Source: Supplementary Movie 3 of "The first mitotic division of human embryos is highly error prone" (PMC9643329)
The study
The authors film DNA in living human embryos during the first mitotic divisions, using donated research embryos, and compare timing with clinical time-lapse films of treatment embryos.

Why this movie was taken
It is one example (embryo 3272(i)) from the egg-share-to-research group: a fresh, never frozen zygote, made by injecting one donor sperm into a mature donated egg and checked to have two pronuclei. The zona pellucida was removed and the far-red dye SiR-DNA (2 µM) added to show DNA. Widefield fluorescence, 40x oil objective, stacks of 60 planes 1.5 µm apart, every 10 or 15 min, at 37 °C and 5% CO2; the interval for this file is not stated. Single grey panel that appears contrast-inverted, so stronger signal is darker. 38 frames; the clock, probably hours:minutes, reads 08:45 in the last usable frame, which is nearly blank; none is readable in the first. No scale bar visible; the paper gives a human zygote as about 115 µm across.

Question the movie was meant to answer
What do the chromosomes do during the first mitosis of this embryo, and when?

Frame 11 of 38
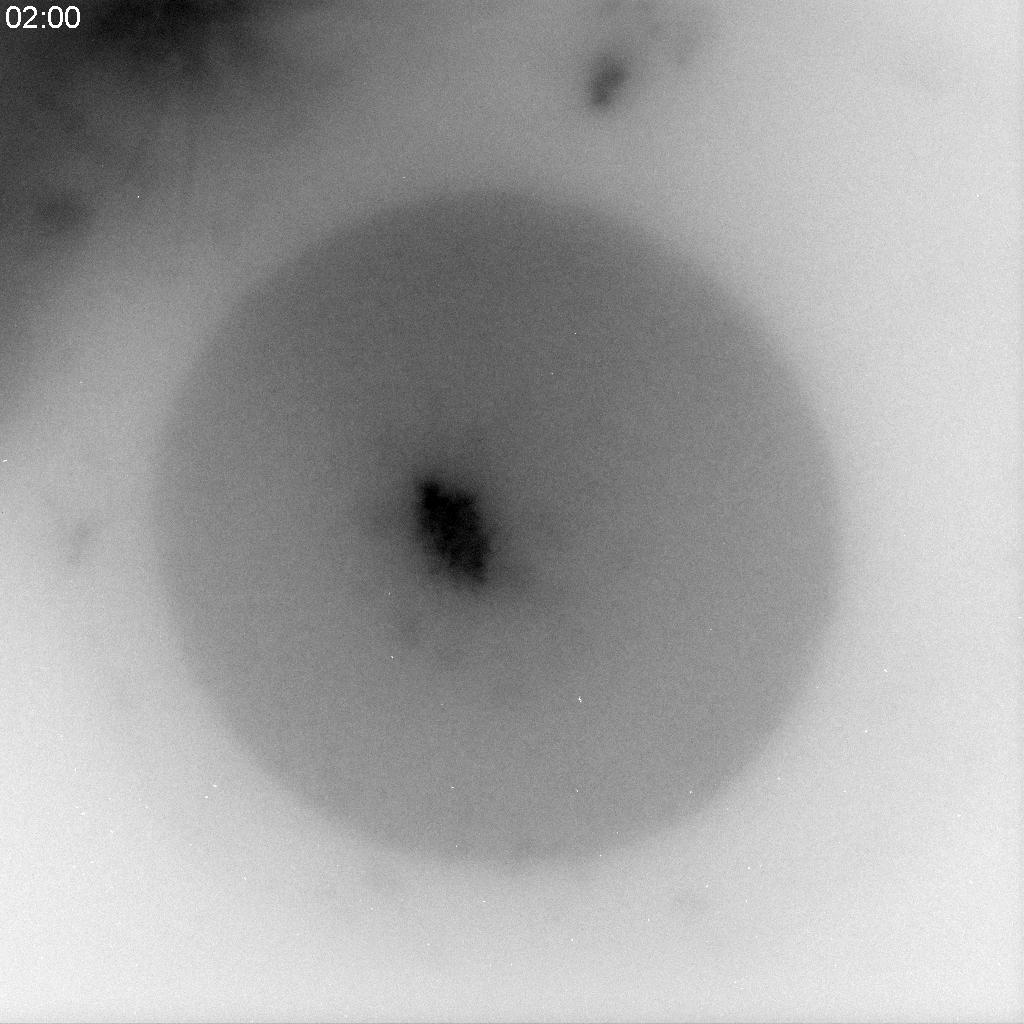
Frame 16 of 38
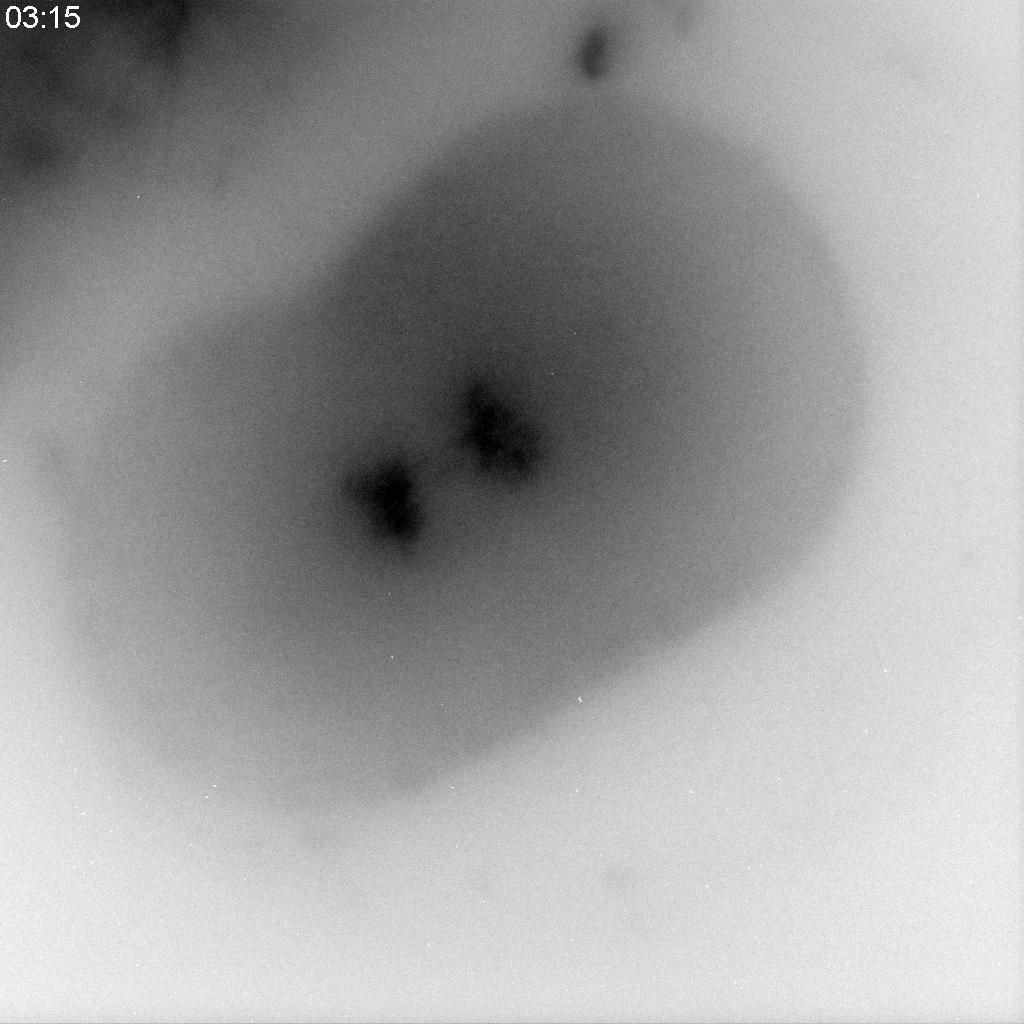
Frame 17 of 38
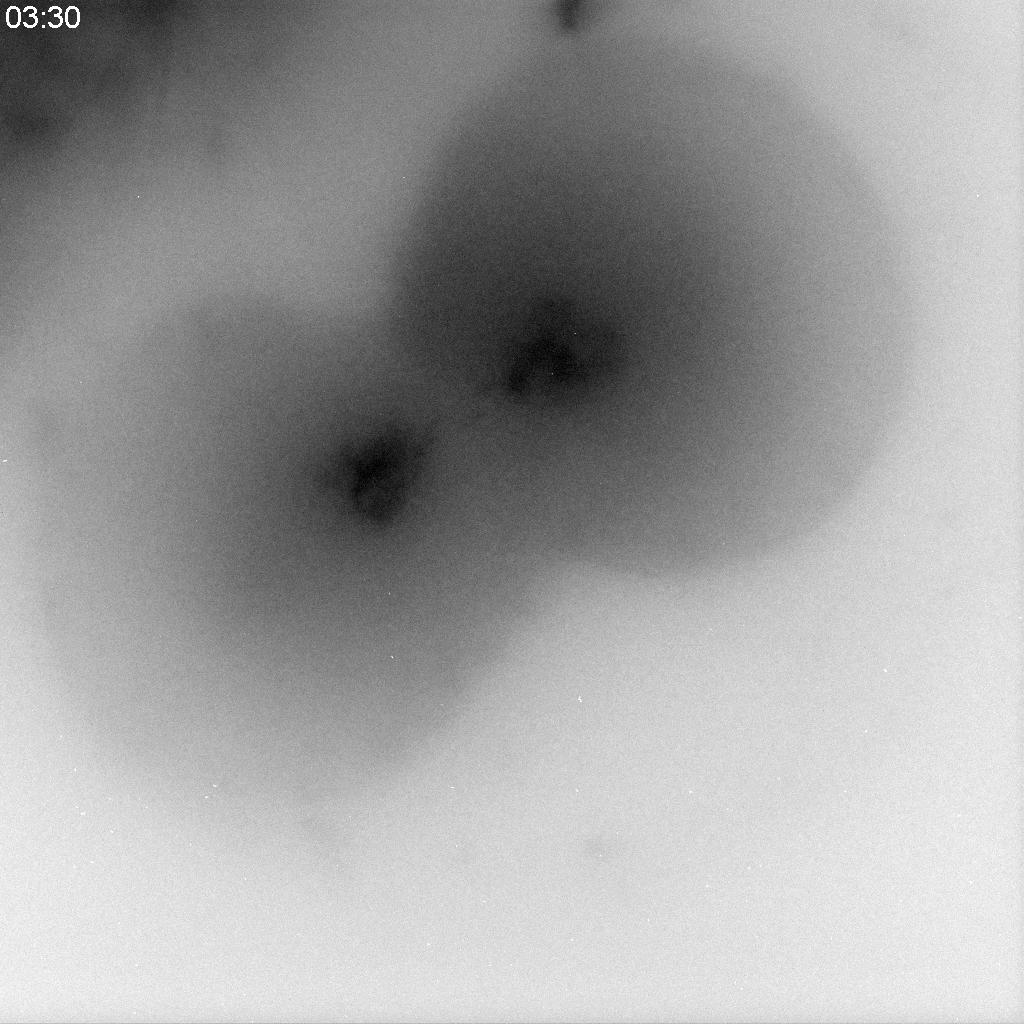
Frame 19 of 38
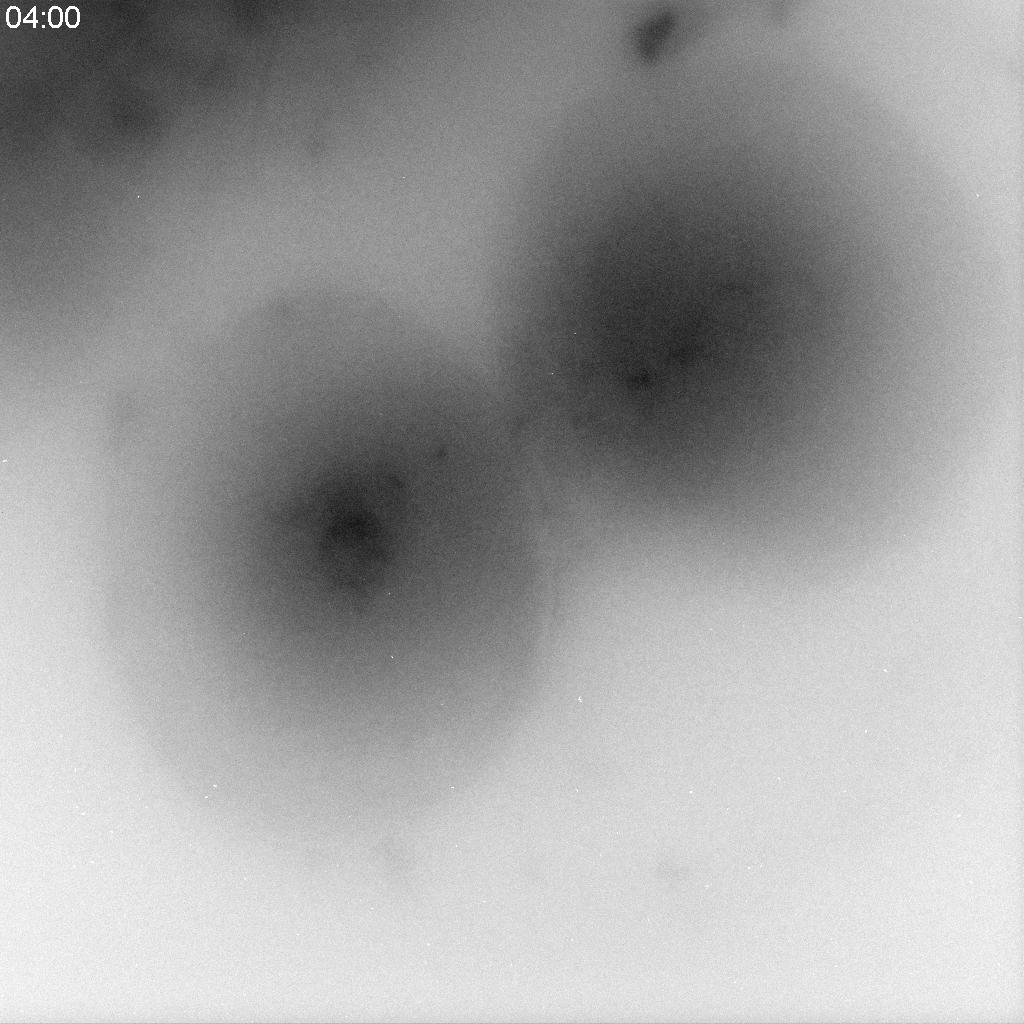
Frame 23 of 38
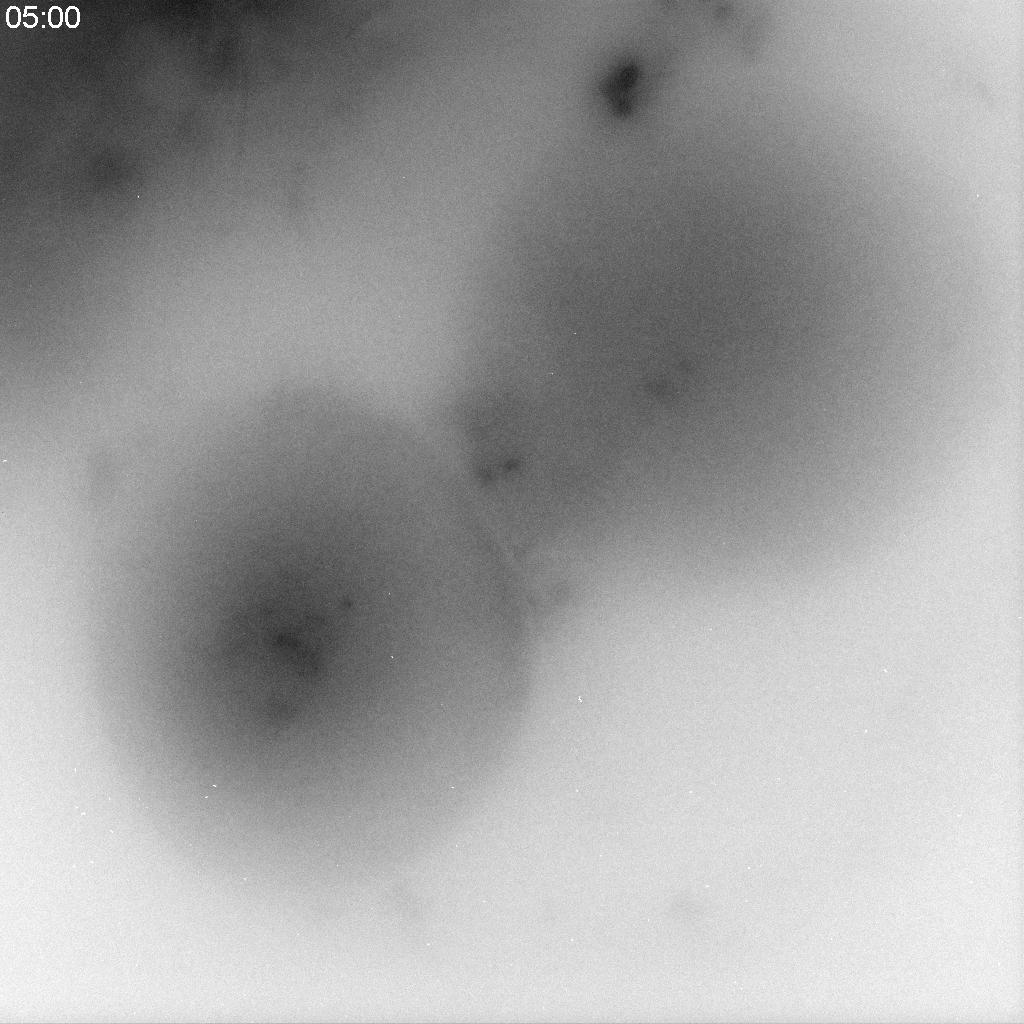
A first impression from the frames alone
Trailing chromatin is hinted at from 03:15, stretches into a beaded trail and ends as spots on both sides of the neck. Seen: faint signal lies between the sets at 03:15, both sets carry tapered extensions facing each other at 03:30, a beaded trail crosses the neck at 03:45, and separate spots remain in both blastomeres by 04:00. Inference: spots on both sides and near the contact fit several lagging chromatids or a bridge that broke better than one late chromosome moving to one pole. Known: human zygotes often missegregate chromosomes. Unlike a single lagging chromosome, a broken bridge would leave DNA damage in both daughters. Light and dye damage could contribute.

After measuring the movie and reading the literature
Beaded DNA trail in a dividing human zygote
In one filmed human zygote, a beaded line of DNA-dye signal is left between the two separating chromosome sets and ends as spots on both sides of the division plane, but the film cannot tell several late chromosomes from a chromosome bridge that broke.

Three tests that would decide whether a bridge broke - the image stack, damage and centromere markers, and sequencing of both cells - cannot be run on this film. A fourth, continuity, could be run and went against the bridge: an artificial unbroken thread of 6 grey levels would have been seen at 03:30-04:00, and the real trail has gaps like those of blank lines. A thread of 3 grey levels would be missed.

What is seen concerns one embryo. After its chromosome sets part at about 03:00, signal lies on the line between them. It is weak at 03:15 (8 of 400 random lines are as strong) and stronger than all 400 random lines at 03:30, 03:45 and 04:00 (the path was chosen by eye). A separate spot count finds no distinct beads before 03:45, five at 03:45, and few afterwards. Spots in the left cell, at the neck and in the right cell can then be followed to 05:00, beyond the first reader's window. Such spots are nearly absent elsewhere in the cell before division. The neck spot brightens after 04:00 and the right spot fades, which focus or stained debris could cause.

The observation therefore stands, with 'beaded' holding from 03:45. The interpretation is undecided. Several late chromatids or fragments, shared by both cells, is my first choice. The paper's own still images keep a bridge alive: selected planes show a thin thread at 03:00 and offset segments at 03:30. A bridge that had already broken by 03:30, or was thinner than detection, would look like this. Granules stained by the dye are also possible, having been reported in human zygotes (PMC11199590).

Late DNA between the sets is clear in 2 of 5 other movies and weak in a third; spots kept on both sides of the neck appear in 0 of 5. The cause is untested. SiR-DNA with light produced anaphase bridges in cell lines at far lower dose (PMC10509460); one clean embryo with the same dye, and errors in 2 of 3 H2B-mCherry embryos, argue only that dye is not the whole story.

The paper already marks this trail as lagging chromosomes, and plots the embryo as such, with a late anaphase onset of about 180 min. A later study ties lagging chromosomes in human first mitoses to induced breaks and to karyotypes (PMC13396663). What remains is small: the spots on both sides after 03:45, not described in what I read. This is a fuller account of a published example, not a new phenomenon.

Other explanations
1. Broken chromatin bridge (about 20%, lowered after the continuity test). For: thread in Fig. 1e at 03:00 and 03:30, facing tapered ends, spots on both sides. Against: no unbroken thread of 6 grey levels or more at 03:30-04:00; break never seen with 15 min frames; 0 of 5 other movies alike. A bridge already broken by 03:30, or thinner than detection, remains possible. 
2. Dye-stained granules or midbody material (about 15%). For: granules labelled by another DNA dye in all human zygotes of PMC11199590; faint debris at the contact in frames 20-23; neck spot gets brighter after 04:00 (1648 to 3415), unlike a fixed amount of DNA. Against: near absence of such spots off the axis, alignment, published thread. 
3. Single lagging chromosome (about 5%): spots in both cells at once speak against it, unless some are granules. 
Cause, separate from these: SiR-DNA plus light. For: anaphase bridges and damage at 20-100 nM in four human cell lines, PMC10509460; 2 uM used here. Against: those bridges join most chromatids; Movie 1 with same dye is clean (n=1); 2 of 3 H2B-mCherry embryos had errors without the dye. Not decided. 
Focus and projection: planes per frame are unknown; they may hide links or make the right-cell spot fade (2731 to 1300), but do not place several beads on one axis.

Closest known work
Nearest: PMC9643329 (source, opened in passages), same embryo and same trail, called lagging chromosomes; left over: later spots on both sides and at the neck. PMC13396663 (opened in passages): live first mitoses of human embryos with Cas9 breaks, lagging chromosomes at anaphase, detached fragments, two-cell karyotypes and secondary breakage; it also reports spontaneous losses. Same: lagging DNA and fragments in the first division. Differs: break made on purpose before division, content sequenced. It cites Voet 2011 (not opened) for breakage-fusion-bridge cycles in human cleavage embryos, and disputes that reading. PMC11199590 (opened in passages): lagging chromosomes in 5 of 31 first mitoses; dye-labelled granules. PMC10509460 (opened in passages): SiR-DNA bridges in cell lines. PMC10875028 (review, opened in passages): micronuclei and chromatin bridges in mammalian embryos. PMC7618924 (opened in passages): lagging chromosomes in blastocysts. PMC7347108 (abstract only): bridge breakage in cultured cells.

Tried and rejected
Unbroken thread of bead-like brightness: rejected by adding artificial threads. One chromosome moving to one pole: disfavoured. Two fixed hot pixels: they do not follow the moving spots. Bright granules present before division: 1 off-axis spot in six frames, so not a general explanation. First random-line script gave no output, rewritten. Chromosome count from spot brightness: dropped, since display scaling, focus and planes are unknown. Micronuclei: not judged, right nucleus blurs from frame 19 and the field is lost from frame 24.

